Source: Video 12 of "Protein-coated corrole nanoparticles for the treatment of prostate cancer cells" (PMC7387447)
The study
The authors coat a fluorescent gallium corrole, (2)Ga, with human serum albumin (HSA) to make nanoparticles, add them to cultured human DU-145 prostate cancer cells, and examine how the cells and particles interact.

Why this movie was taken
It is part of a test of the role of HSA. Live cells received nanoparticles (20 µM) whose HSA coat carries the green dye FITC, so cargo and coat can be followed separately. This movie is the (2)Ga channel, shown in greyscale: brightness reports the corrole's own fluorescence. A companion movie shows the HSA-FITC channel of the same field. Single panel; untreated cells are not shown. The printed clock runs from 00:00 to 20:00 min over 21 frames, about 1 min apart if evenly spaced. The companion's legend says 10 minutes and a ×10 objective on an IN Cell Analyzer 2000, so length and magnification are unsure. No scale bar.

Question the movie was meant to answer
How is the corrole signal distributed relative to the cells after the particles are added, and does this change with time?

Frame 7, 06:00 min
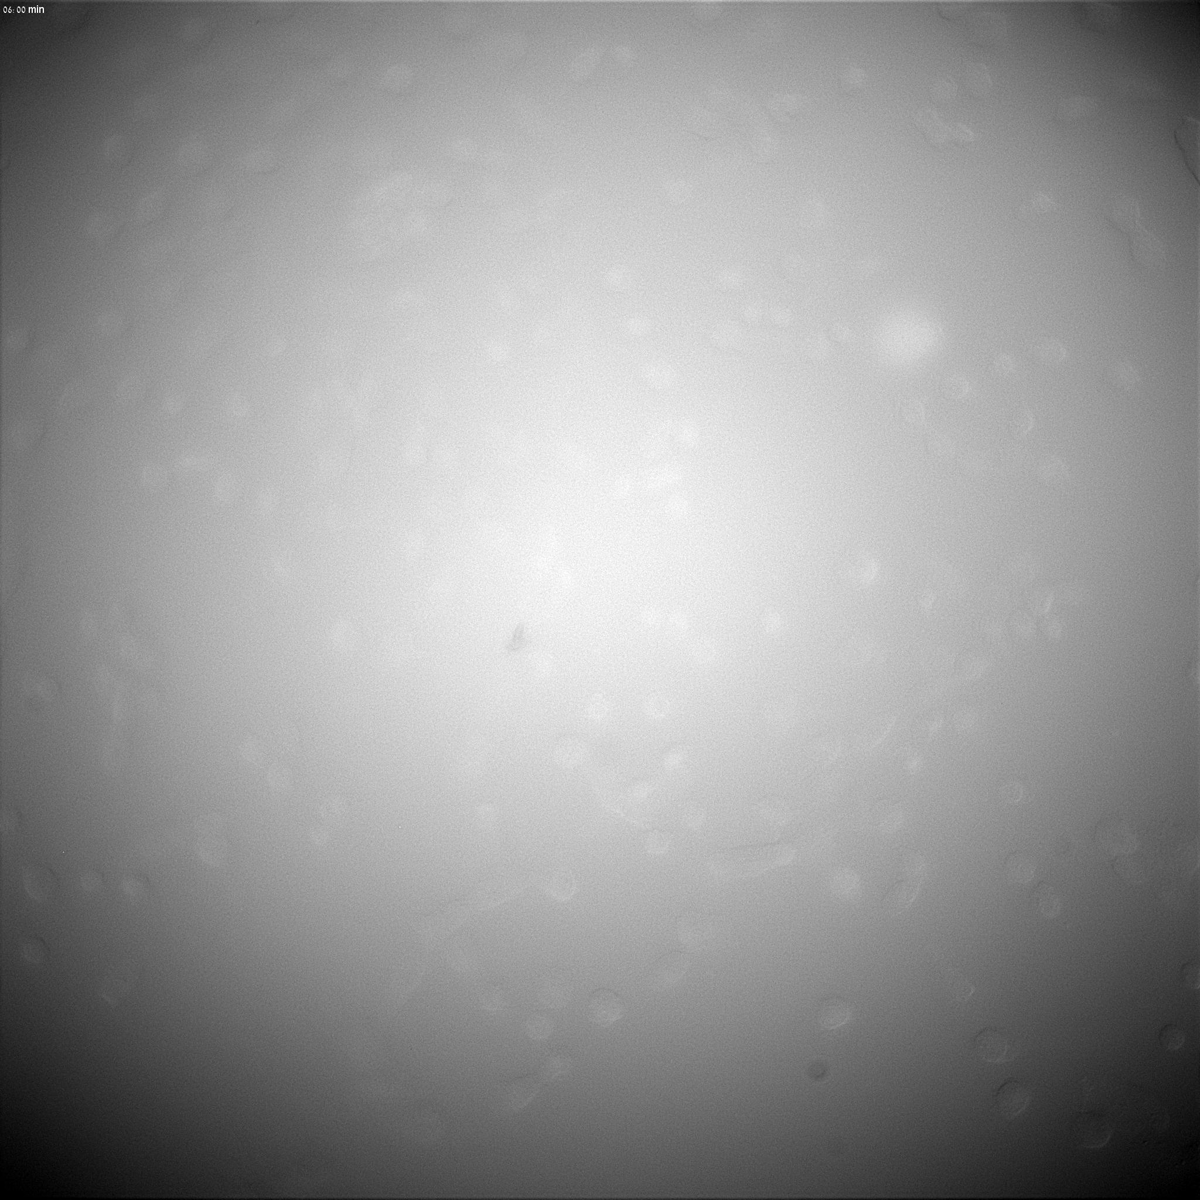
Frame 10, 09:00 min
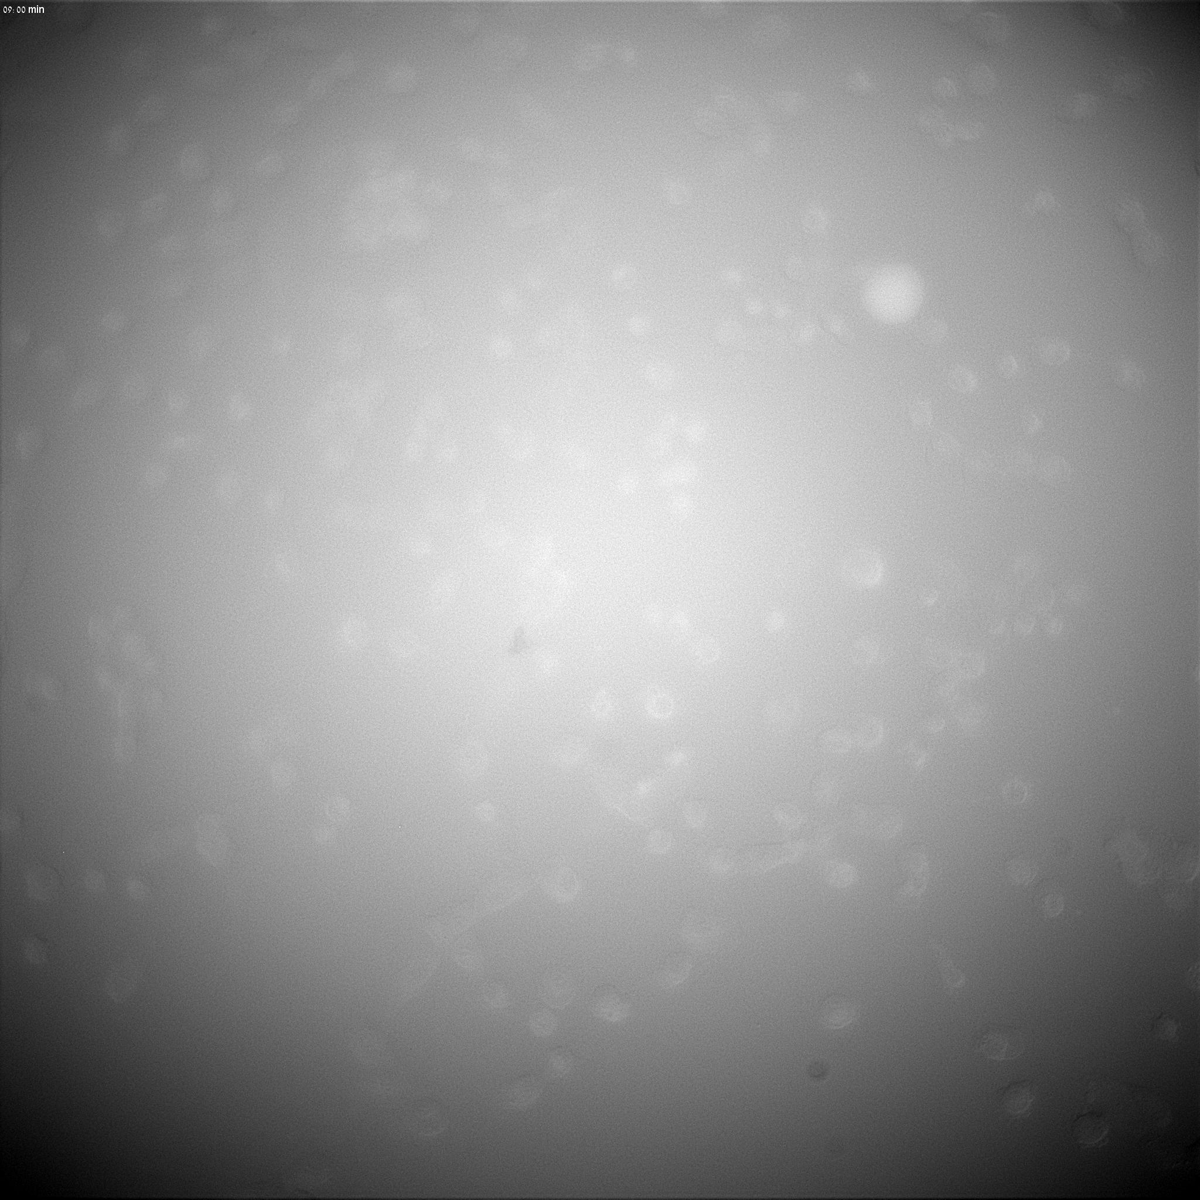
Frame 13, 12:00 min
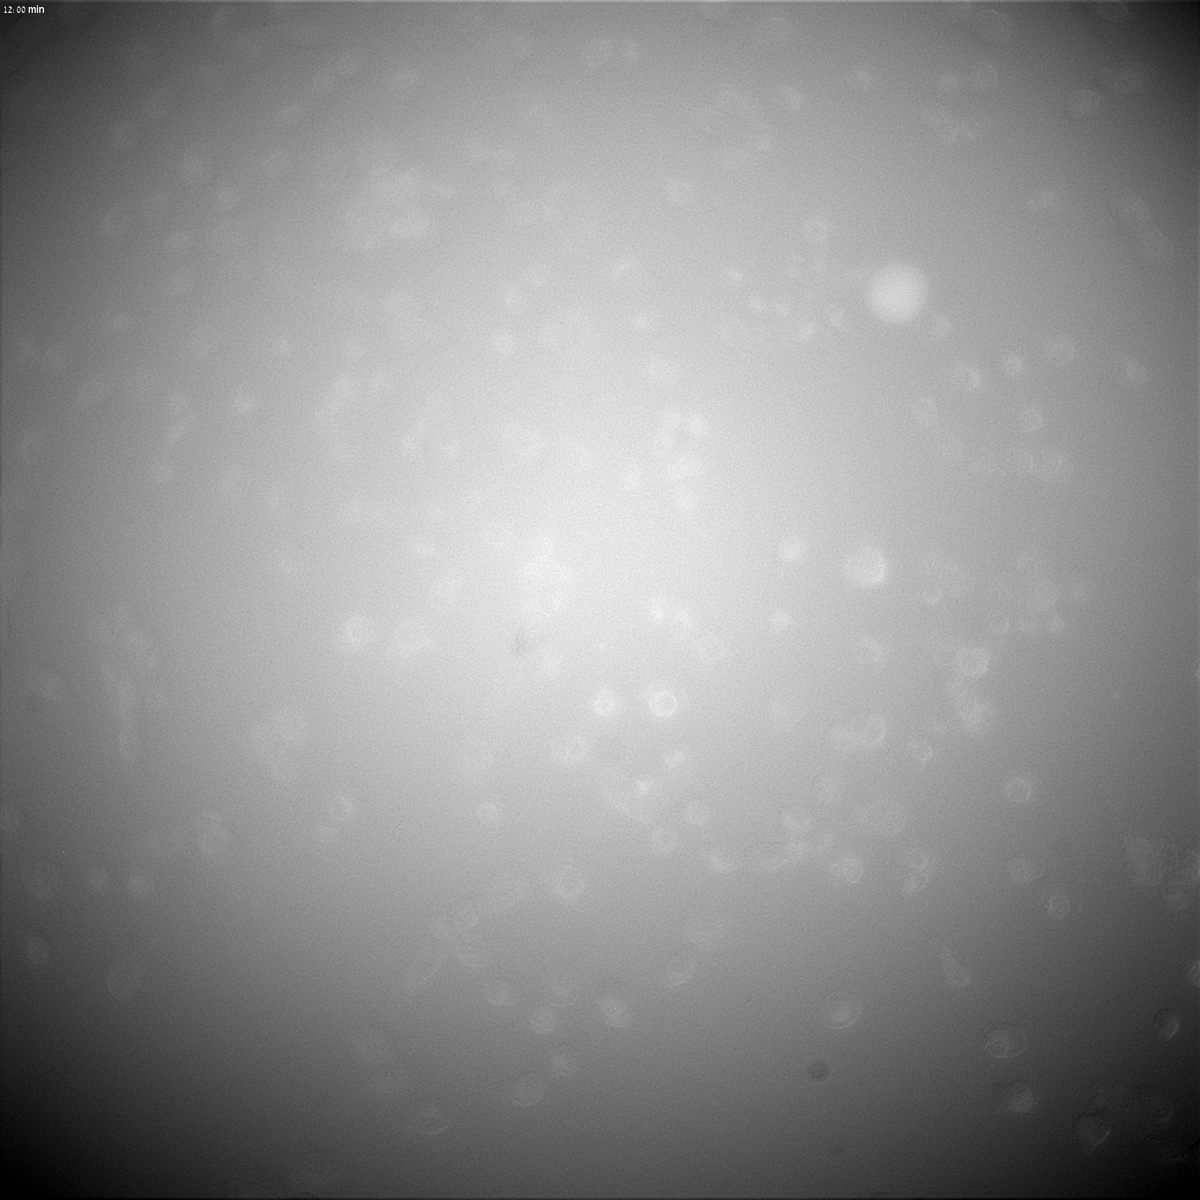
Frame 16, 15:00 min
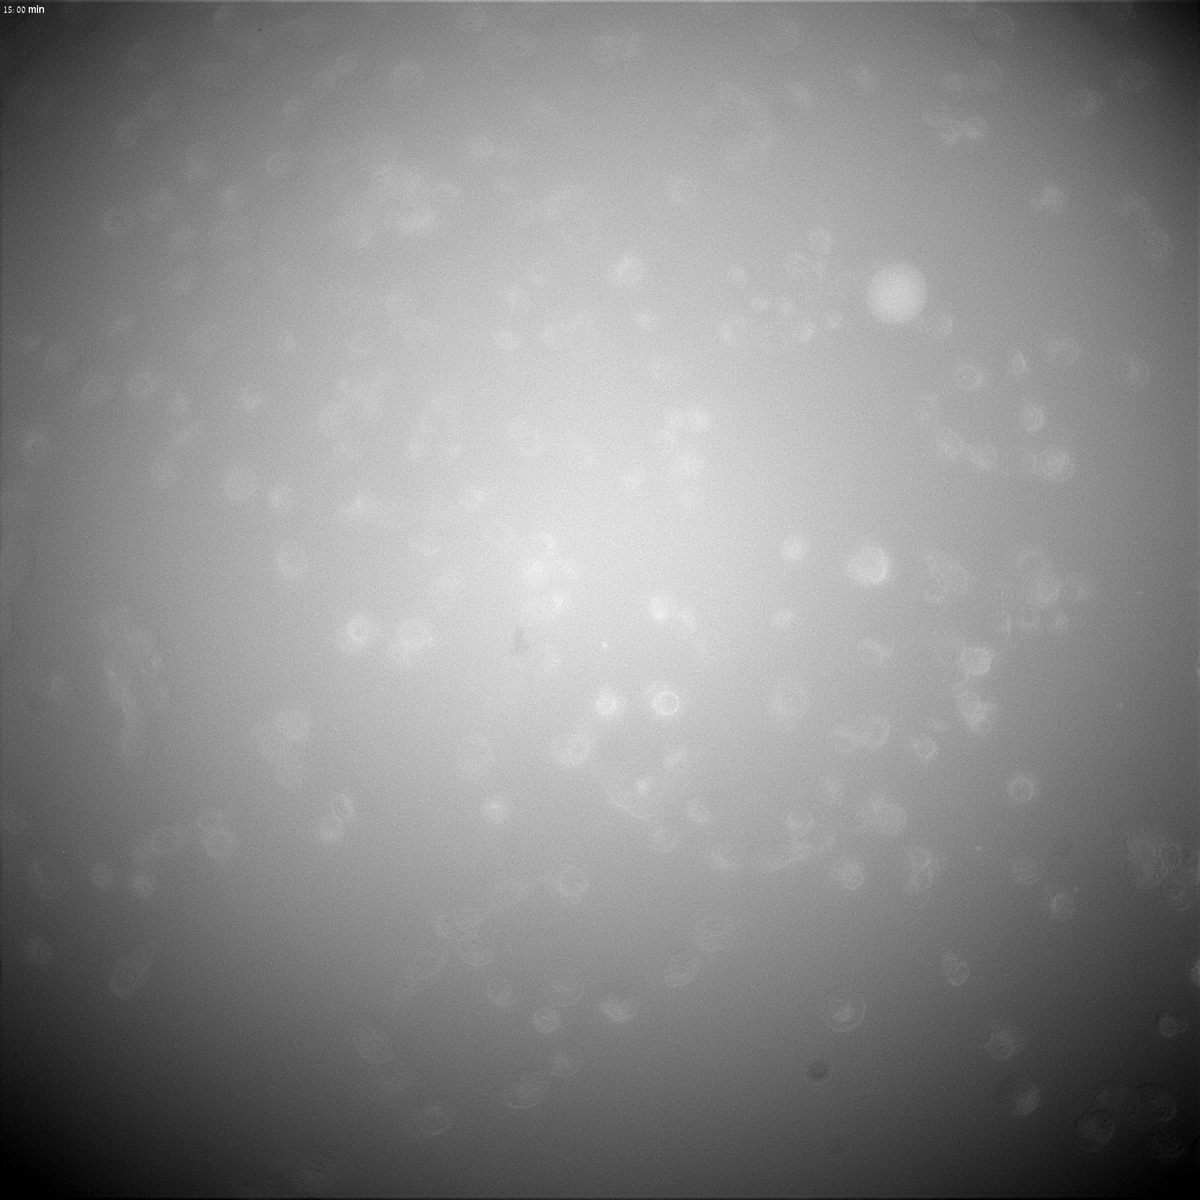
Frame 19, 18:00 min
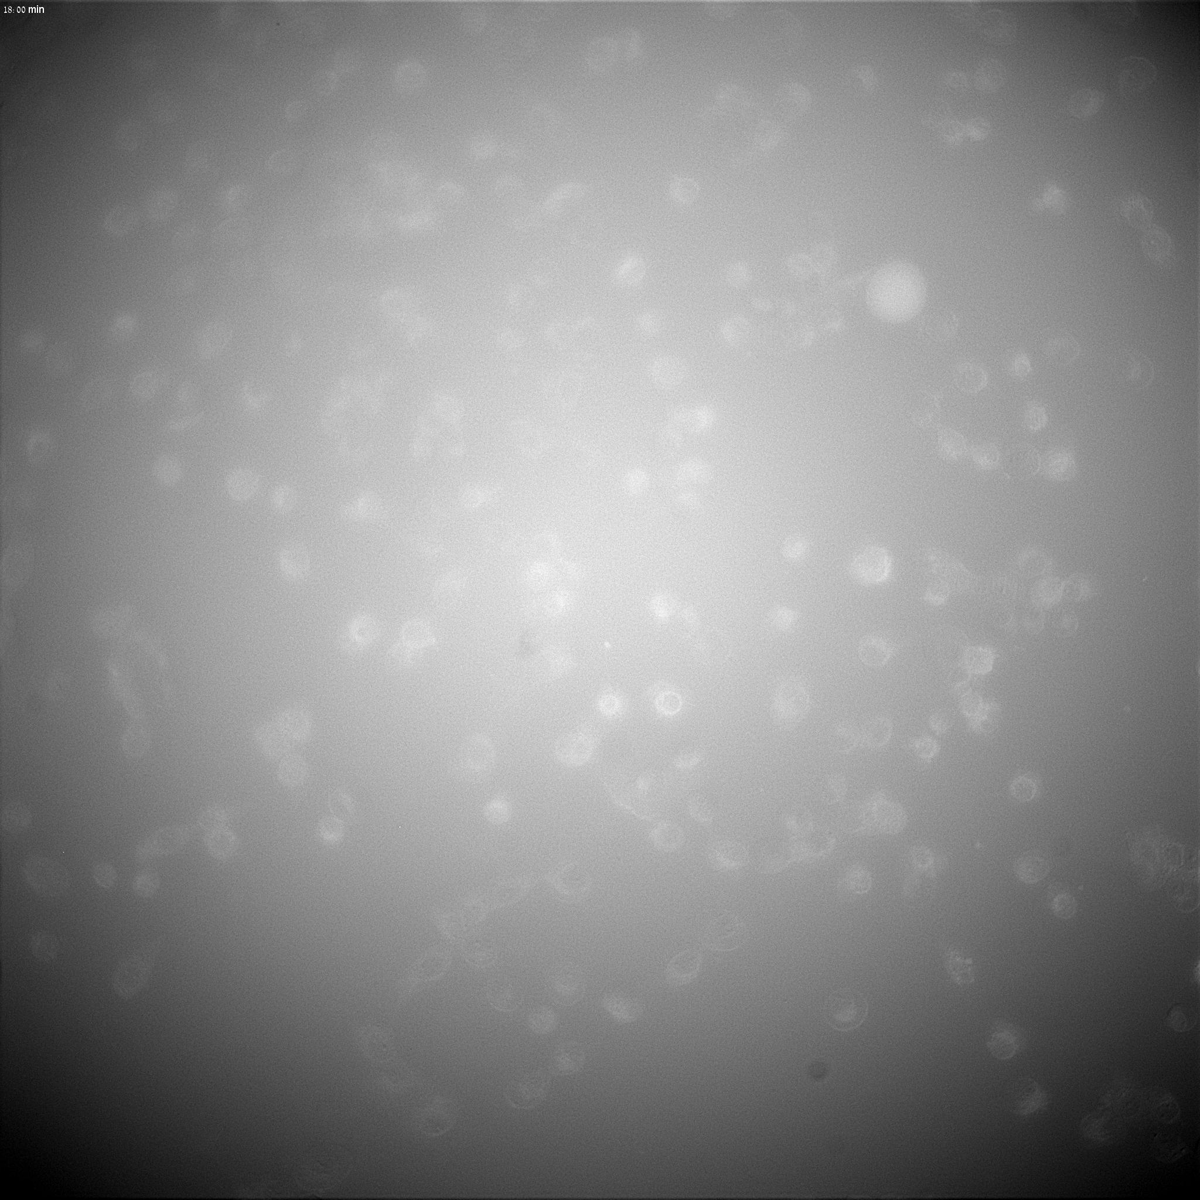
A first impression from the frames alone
Some cells brighten, fade, then brighten again as wider discs or rings. Seen in frames: round cells visible as compact bright bodies around frames 6-10 become faint or soft around frames 12-16, then return as broader discs or rings by frames 19-21. The notes record the fading, and that most faded cells still excluded albumin, but do not connect it to the refill. Inference: osmotic swelling could dilute membrane-bound or cytoplasmic corrole while the barrier still holds, and later rupture could let the cell refill. A fade could then be an early sign of lysis. Focus drift is a serious alternative.

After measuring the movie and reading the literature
Swelling, leaking cells appear to dim, then brighten
Prostate cancer cells given a glowing drug often dim as they swell and brighten when their membrane lets albumin in, but most of that change can be explained by glowing medium being pushed aside and then flowing in.

In this movie cells lie in glowing medium. A cell without drug is a dark hole; corrole fills the hole and then outshines the medium. The companion movie shows albumin-FITC, which intact cells exclude, so it marks both swelling and the moment the membrane lets albumin in.

The first reader saw something real. Cells do brighten, fade and brighten again. Followed forward from FITC holes, 65 of 186 do so; tracked back from bright spots at the end, 21 of 123. The first count may be inflated by lost cells and the second favours cells that end bright. Cell-free spots do not behave this way, though the smallest fades are near noise.

The return of signal is tied to membrane failure. In 82 of 102 cells chosen without regard to corrole, brightness steps up at the cell's own albumin entry, more than in any of 2,000 shuffles; cells that stay intact do not step. That speaks against focus drift as the main cause.

Before entry, cells swell: the FITC hole widens and deepens, and confocal cells enlarge while black for albumin. Swelling pushes aside more glowing medium and lowers apparent brightness. Frame 1 puts this effect at about a fifth of the FITC hole. After correction, integrated corrole rises before entry in 68 of 102 cells, so for most the fade is not loss of drug. About half of the 21 stricter faders keep some central dip; one confocal cell dims at its centre while its total rises, which fits dilution. The proposed dilution may therefore contribute, but 37 of 105 faders had not leaked by the end, so a fade does not reliably announce lysis within this movie.

I first read the later rise as extra corrole soaking into opened cells. The selection-free test does not support this: after correction the early step is no larger than shuffled, and its sign depends on the correction. A later climb in the biased sample and 4 of 7 confocal regions ending above their earlier maximum keep the idea open.

The paper reports early corrole, late albumin and necrosis, not the per-cell link. Swelling before permeabilisation and volume by dye exclusion are known. What remains is a caution for this field: brightness changes mix uptake with cell shape and leakage. Limits: one widefield field, one confocal field without shuffle control, no z-stack, uncertain frame interval, approximate correction.

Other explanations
1. Focus drift: 10% as main cause, plausible in single fades. For: no z-stack; edge of the bright body sharpens. Against: return follows each cell's own entry, while intact cells do not step.
2. Bleaching or falling light: 5%. For: mean grey falls from 162 to 137. Against: contrast is divided by background; cannot rebrighten single cells.
3. Real corrole loss before lysis: 15%. For: 34 of 102 cells do not have a positive corrected slope before entry; 9-11 of 21 faders keep a corrected fall. Against: 68 of 102 rise; hand-picked confocal whole-cell totals are mostly flat or rising.
4. Osmotic dilution as proposed: 15% alone, 50% as a contributor. For: larger area, c4. Against: signal is not simply conserved, uptake continues in most cells.
5. Extra corrole accumulation after entry, beyond refill: 30%. For: late climb in sample a; 4 of 7 confocal regions end above their pre-entry maximum. Against: corrected early step no better than shuffled.
6. Tracking slip or crowding: 5% for the entry step; likely for some counted fades.

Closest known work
Nearest opened: PMC10657445 (passages): cell swelling precedes and can trigger membrane permeabilisation in regulated necrosis; same order of events, other stimuli, no fluorescent drug. PMC5989133 (passages): cell volume from exclusion of a fluorescent medium; same optical principle, red cells. PMC8720079 (passages): dextran entry in dying cells. PMC6381154 (passages): earlier corrole-protein particles in DU-145 cells, corrole in ER and lysosomes at 24 h; no fade or entry step in passages read. PMC7387447 (source, opened): same movies, not analysed per cell. PMC7835517 (abstract only): necrotic volume increase. Left as new: only that, in this field, apparent corrole changes track swelling and albumin entry cell by cell.

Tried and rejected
Extra uptake after entry as a general claim: not supported once cells are chosen without regard to corrole. My first sample was biased to bright cells; it gave fewer fades (21 of 123) and bigger steps (0.034). Fade as a reliable warning of lysis: 37 of 105 faders had not admitted albumin by frame 21 (4 of 21 in the stricter sample), though the movie may end too soon. Global drift: under 1 px per frame after frame 2 on the valid frame-to-frame estimates. Displacement as the whole cause of the fade: not at 0.2-0.25; nearly at 0.4 (3 of 21 left), above the frame-1 estimate. A check returned no output and was rerun as a check.

